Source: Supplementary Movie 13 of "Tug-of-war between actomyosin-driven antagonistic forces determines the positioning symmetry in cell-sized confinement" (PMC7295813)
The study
The authors enclose metaphase Xenopus laevis egg extract in water-in-oil droplets coated with a lipid monolayer and flattened between PDMS-coated glass slides. There are no living cells. On warming to 20 °C, actin polymerizes and the network gathers organelles into one round body, the "cluster". They study how actin structures relate to the cluster's position. Nocodazole is added to block microtubules.

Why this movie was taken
To look by confocal microscopy at F-actin around the cluster and between it and the droplet boundary. One droplet is shown in greyscale. No added protein or inhibitor is stated, so it is probably a control droplet. The fluorescence should be TMR-LifeAct, which labels actin filaments (brighter means more F-actin); myosin and organelles are not labelled. Chamber height 30 µm; scale bar 50 µm. The printed clock (min:s) runs from 1:00 to 5:50, 30 frames, about 10 s apart; its zero is probably encapsulation, but this is not certain.

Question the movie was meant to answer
How are F-actin and the cluster arranged in the droplet, and does either change over time?

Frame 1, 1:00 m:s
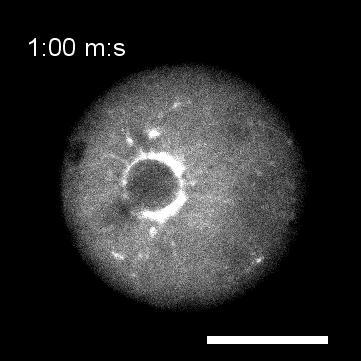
The system is cell-free cytoplasm: metaphase frog egg extract sealed in a lipid-lined droplet about 100 µm wide, with microtubules blocked so that actin and myosin do the mechanical work. In such extracts, actin nucleates and turns over continuously while myosin II pulls filaments together. The contracting network typically flows inward, sweeps organelles into a compact cluster, and is replenished by disassembly and diffusion of monomers back outward. Because the cluster feels both the contracting network and any actin linking it to the boundary, its position reports the balance of these forces. The experiment asks which F-actin structures surround it and whether they change.

By 1:00 the extract has already built a cluster. A round core about 22 µm across, low in LifeAct and presumably packed with organelles that exclude filaments, is wrapped in a dense F-actin shell. The shell is uneven: thick on the side facing the droplet's interior, thin on the side facing the nearest boundary, and almost interrupted at one point. The cluster sits roughly 13 µm off-centre. A diffuse F-actin network fills the surrounding extract, with scattered bright foci and a few faint strands near the thin side. Those strands may be links to the boundary, but one frame cannot show whether they bear tension or whether the cluster is moving.

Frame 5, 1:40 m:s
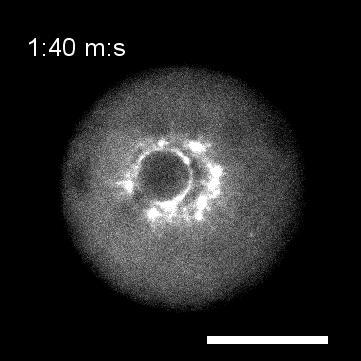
The actomyosin network is contracting inward from several sides and carrying F-actin onto the cluster. Foci on the near-boundary side and flank have the shortest way to go and come within about 10 µm of the core by 1:20. On the far side, scattered foci link into a faint, curved chain, then close in and merge into a thick, broken arc about 10 µm from the core. They travel roughly 25 µm in the last 30 s, about 0.8 µm/s. Such concerted motion fits myosin pulling a connected network far better than diffusion does, so the foci are better read as condensing pieces of this network than as fixed structures.

Meanwhile the older shell thins, especially on the interior side, so its filaments are probably disassembling faster than new ones arrive. The outer extract also dims, as expected if its filaments are swept inward, though bleaching may add to this. The cluster first moves about 4 µm inward, until 1:20, as the near-side foci reach it. It then turns and starts back outward while the far-side arc closes in, ending roughly 9 µm off-centre. The near-side network may have pushed it inward; no continuous link to the boundary is visible.

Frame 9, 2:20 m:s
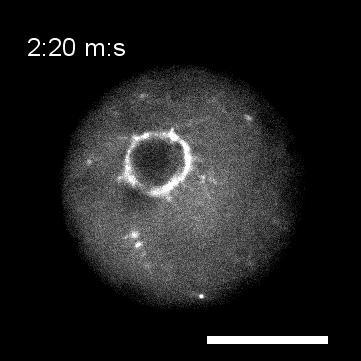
The contracting actomyosin front lands on the cluster and becomes its new shell. The broken arc closes the last few micrometres within about 20–30 s, slowing as it meets the core, while the remnant of the old shell inside it fades or merges. By 2:20 a single, nearly continuous F-actin ring remains. The shell is therefore renewed by incoming waves, and the one seen at 1:00 was probably an earlier wave.

During landing, the cluster moves about 6 µm away from the arc, mostly by 2:00, leaving it roughly 14–15 µm off-centre. Lopsided contraction could push it outward. Short F-actin strands, about 10 µm long, already leave pointed shell corners on the near-boundary side by 2:00, so they may also pull. A longer one, nearly 20 µm, is clear only by 2:10–2:20 and runs obliquely toward a focus near the flank boundary. It comes after most of the shift, and no strand visibly reaches the boundary in this plane.

Meanwhile new foci appear near the boundary and in the outer extract, and a pair between the cluster and the far boundary brightens. They probably seed another contracting network, though they have not yet linked up.

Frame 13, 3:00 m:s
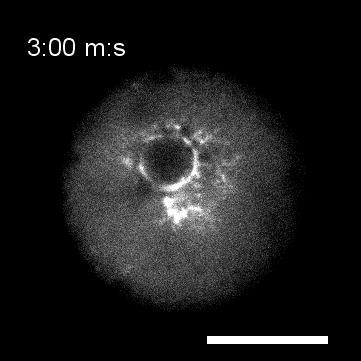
A second actomyosin wave is now contracting onto the cluster, so shell renewal repeats: the incoming material is again roughly 10 µm from the core, about 80 s after the previous wave was there. As suspected, the earlier foci seed it. By 2:40 patches of F-actin surround the cluster, some linking into a curved strand on the far side by 2:50. A focus from the boundary travels about 35 µm in 40 s (about 0.9 µm/s) and joins the brightening pair in a dense aggregate almost touching the shell. This wave also arrives from the near-boundary side and flank, where it is closest, but is heavier on the interior side.

Meanwhile the old shell thins and breaks, its pointed corners largely smoothing away, probably through filament turnover. The cluster moves 4–5 µm, mostly after 2:40, but more along the boundary than away from it: its distance from the droplet centre falls only about 2–2.5 µm, to 12–13 µm. It moves in the same direction as the foci closing on its outer flank, so that side of the wave may push it. The network on the other side may instead drag it, as some foci approach from there too.

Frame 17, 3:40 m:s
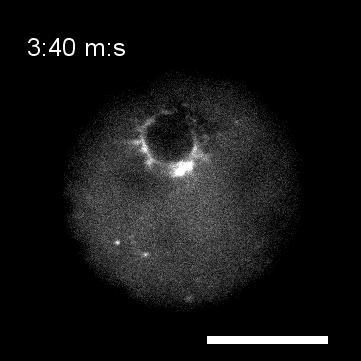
The second actomyosin wave lands and the cluster moves outward again, farther than before. It shifts by about 9 µm toward the nearest boundary, at roughly 0.25 µm/s until 3:30 and then more slowly, ending 21–22 µm off-centre. The dense interior-side aggregate follows it, compacts and docks by about 3:30, then travels with it. The smaller patches around the cluster also close in, leaving F-actin spikes on its flanks.

The cluster moves away from the largest actin mass, so a simple pull toward that mass cannot explain the shift. The aggregate may push it, or links to the boundary may pull. In related extract droplets, contracting bridges or transient boundary attachments are thought to draw the cluster outward [PMC13639344, PMC7173961]. Here short F-actin spurs point from the broken outer shell toward the near boundary at 3:10–3:30, but none visibly spans the gap; faint bridges or links outside this confocal plane could be missed.

Outer F-actin dims again, probably through sweeping inward plus bleaching, while small foci appear on the far side; one moves in from the boundary from about 3:20, possibly seeding a third wave.

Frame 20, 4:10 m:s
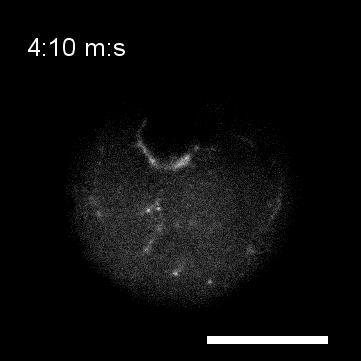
A third actomyosin wave is contracting toward the cluster, confirming that the far-side foci were its seeds. The leading pair travels about 16–21 µm in 30 s (roughly 0.6 µm/s), gathers small neighbours and stops short of the shell by about 17 µm. By 4:00–4:10, curved F-actin strands also come away from the boundary on both flanks, and a short strand and further foci trail behind. The network therefore appears to detach around much of the visible periphery, though its far-side foci lead. At equal distances from the droplet boundary, this wave trails the second by about 100 s, somewhat longer than the roughly 80 s between the first two near the cluster.

The second wave's docked aggregate flattens and fades against the shell, and the flank spikes shrink, as expected if filaments relax or disassemble after landing. The cluster's interior edge barely moves, so the outward shift has probably stalled.

The near-boundary half of the shell disappears, but the diffuse LifeAct signal around it vanishes too. Focus or illumination loss could explain this, so neither shell disassembly nor boundary links can be judged there.

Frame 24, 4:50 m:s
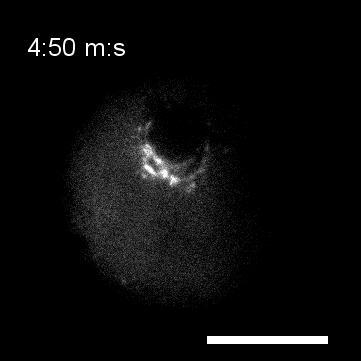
The third actomyosin wave becomes a connected network and begins merging with the cluster's shell. By 4:20 the flank strands have broken into beads and moved inward; by 4:30 the flanks and central foci join in one arc spanning the cluster's interior side. The far flank closes fastest, apparently faster than 1 µm/s, as if the connected network shortened along its length. The arc then advances at roughly 0.5–0.9 µm/s until 4:40 and 0.3–0.4 µm/s after that, slowing near the cluster. It is about 10 µm from the core near 4:35–4:40, some 95–100 s after the second wave was there. As the arc shortens and thickens, F-actin bridges join it to the dimming old shell on one shoulder by 4:40. By 4:50 they form a bright mesh there, while a thinner strand wraps the opposite flank.

This visible coupling could transmit wave force to the cluster. The interior edge moves about 2–3 µm inward by 4:40, much like the inward step before the second landing, then 1–1.5 µm back outward by 4:50. The outer extract is almost free of foci, apart from one faint boundary spot. Uneven fluorescence loss still prevents judging links behind the cluster.

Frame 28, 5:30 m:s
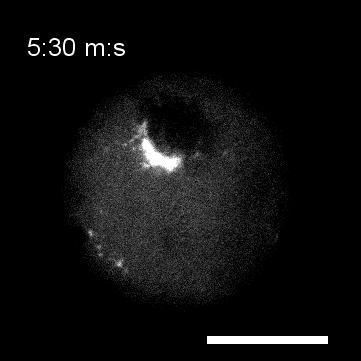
The third actomyosin wave lands and compacts into a dense crescent on one interior shoulder of the cluster. The F-actin mesh closes its holes by about 5:20 and becomes more solid, as expected if myosin pulls the filaments together, though returning fluorescence may add to its brightness. The strand around the opposite flank breaks into a patch and fades, so this wave renews the shell on one side only.

The cluster's interior edge moves outward by about 4 µm, mostly by 5:10, with the crescent following. Outward motion thus accompanies landing for a third time, and the cluster now lies about 25–27 µm off-centre. The diffuse signal behind it returns, so its earlier loss was largely an imaging effect. The LifeAct-poor region is no longer round but drawn out obliquely, nearly twice as long as wide. The cluster itself may be deformed, or actin-depleted extract may adjoin it; without an organelle label these cannot be told apart. No clear shell or bridge appears on the boundary side in this plane, which gives the boundary-pull idea no support here. A thin F-actin spike instead points from the loaded shoulder toward the flank.

By 5:30 a row of foci lines the far boundary, with a faint one on the opposite flank, probably seeding a fourth wave.

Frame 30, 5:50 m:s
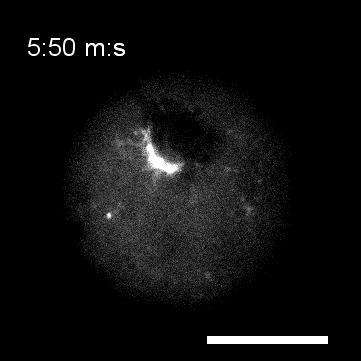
A fourth actomyosin wave leaves the boundary and contracts toward the cluster, confirming that the foci seen at 5:30 were its seeds. The far-side row draws into a diffuse patch, then a compact spot with a faint partner, advancing about 15 µm in 20 s. A focus on the opposite flank moves in about 16 µm (roughly 0.8 µm/s), and other faint foci appear on that side, not yet joined into an arc. Judged by distance from the droplet boundary, the interval depends on where it is read: the leading far-side foci trail those of the third wave by about 2 min, but the opposite flank repeats after about 85–95 s, much like its earlier intervals. The cycle as a whole is therefore not clearly slowing; its sides are out of step.

The third wave's crescent meanwhile thins, presumably because disassembly now exceeds supply, and a faint F-actin tail extends from it into the interior. The cluster shifts about 2–3 µm inward, mostly after 5:40, but stays far off-centre and its LifeAct-poor region stays elongated. Inward motion before landing thus recurs. The incoming network may drag the cluster, or the weakening crescent may push it less; no continuous link to the boundary is visible in this plane.

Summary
The droplet of metaphase extract behaves as a contractile actin system, with microtubules blocked. F-actin gathers near the boundary, links into networks and contracts inward, mostly at about 0.4–0.9 µm/s and slowing near the cluster. Myosin probably supplies the pull, though it is unlabelled, and filament disassembly presumably recycles actin for the next round. At 1:00 a LifeAct-poor cluster, presumably packed with organelles, already has an uneven F-actin shell and lies 12–13 µm off-centre. A first wave lands by 2:20 and forms a nearly continuous shell. A second docks by 3:30 as a dense aggregate. A third merges with the old shell from 4:40 and compacts by 5:30 into a one-sided crescent. A fourth is moving inward at 5:50. Between landings the older F-actin thins, so waves renew the shell. The cluster steps a few micrometres inward as each wave closes in and moves outward as its far side lands, with a net outward drift: about 8 µm off-centre at 1:20, 14–15 µm at 2:20, 21–22 µm at 3:40 and roughly 24 µm at 5:50.

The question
The movie answers it partly. It clearly shows that F-actin surrounds the cluster, that repeated waves carry more in from the periphery, and that both F-actin and the cluster change. The shell is uneven at 1:00, nearly closed at 2:20, loaded on the interior side at 3:40 and a crescent at 5:50, while the cluster moves toward the edge. In related droplets, waves are thought to carry the cluster inward while crosslinked actomyosin bridges, or transient attachments, pull it to the boundary [PMC13639344, PMC7173961]. Short outward strands at 2:00, an oblique strand nearly 20 µm long at 2:20 and outward spurs at 3:10–3:30 are candidates for such bridges, but none visibly reaches the boundary. One confocal plane, fading signal and uneven fluorescence from about 4:00 to 5:00 could hide one. Which force moves the cluster therefore remains untested, and this is one droplet.

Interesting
First, the direction of motion seems tied to which side of a wave arrives. In the first two cycles the cluster moves inward as near-side or flank F-actin reaches it, and outward as the far-side front closes in. Another droplet of the same study, whose cluster oscillates, shows the same order: its outward jumps begin as far-side waves land. Waves could push from each side in turn, or near-side waves could sweep away bridges that then re-form. Confidence is good for the timing, low for the cause. Test: ablate one side of a wave, or a candidate strand, and track the cluster in 3D.

Second, the droplet's sides are out of step. On one flank waves repeat every 80–100 s with no clear slowing, whereas the foci that lead the third and fourth waves come from another flank, with intervals rising to about 2 min. Local actin supply or distance from the cluster could set each side's timing. Confidence is moderate, with so few cycles. Test: measure intervals by boundary sector in many droplets at low light dose.

Third, the cluster's off-centre direction turns by roughly 80° around the droplet while its shell becomes one-sided near the edge. A single fixed tether fits this turn poorly; changing attachments or wave asymmetry fit better. The narrow gap may also leave too little network to form a wave, so off-centre position and lopsided delivery could reinforce each other. Confidence is good for the pattern, low for feedback. Test: hold the cluster at set positions with magnetic beads and measure F-actin arriving on each side.

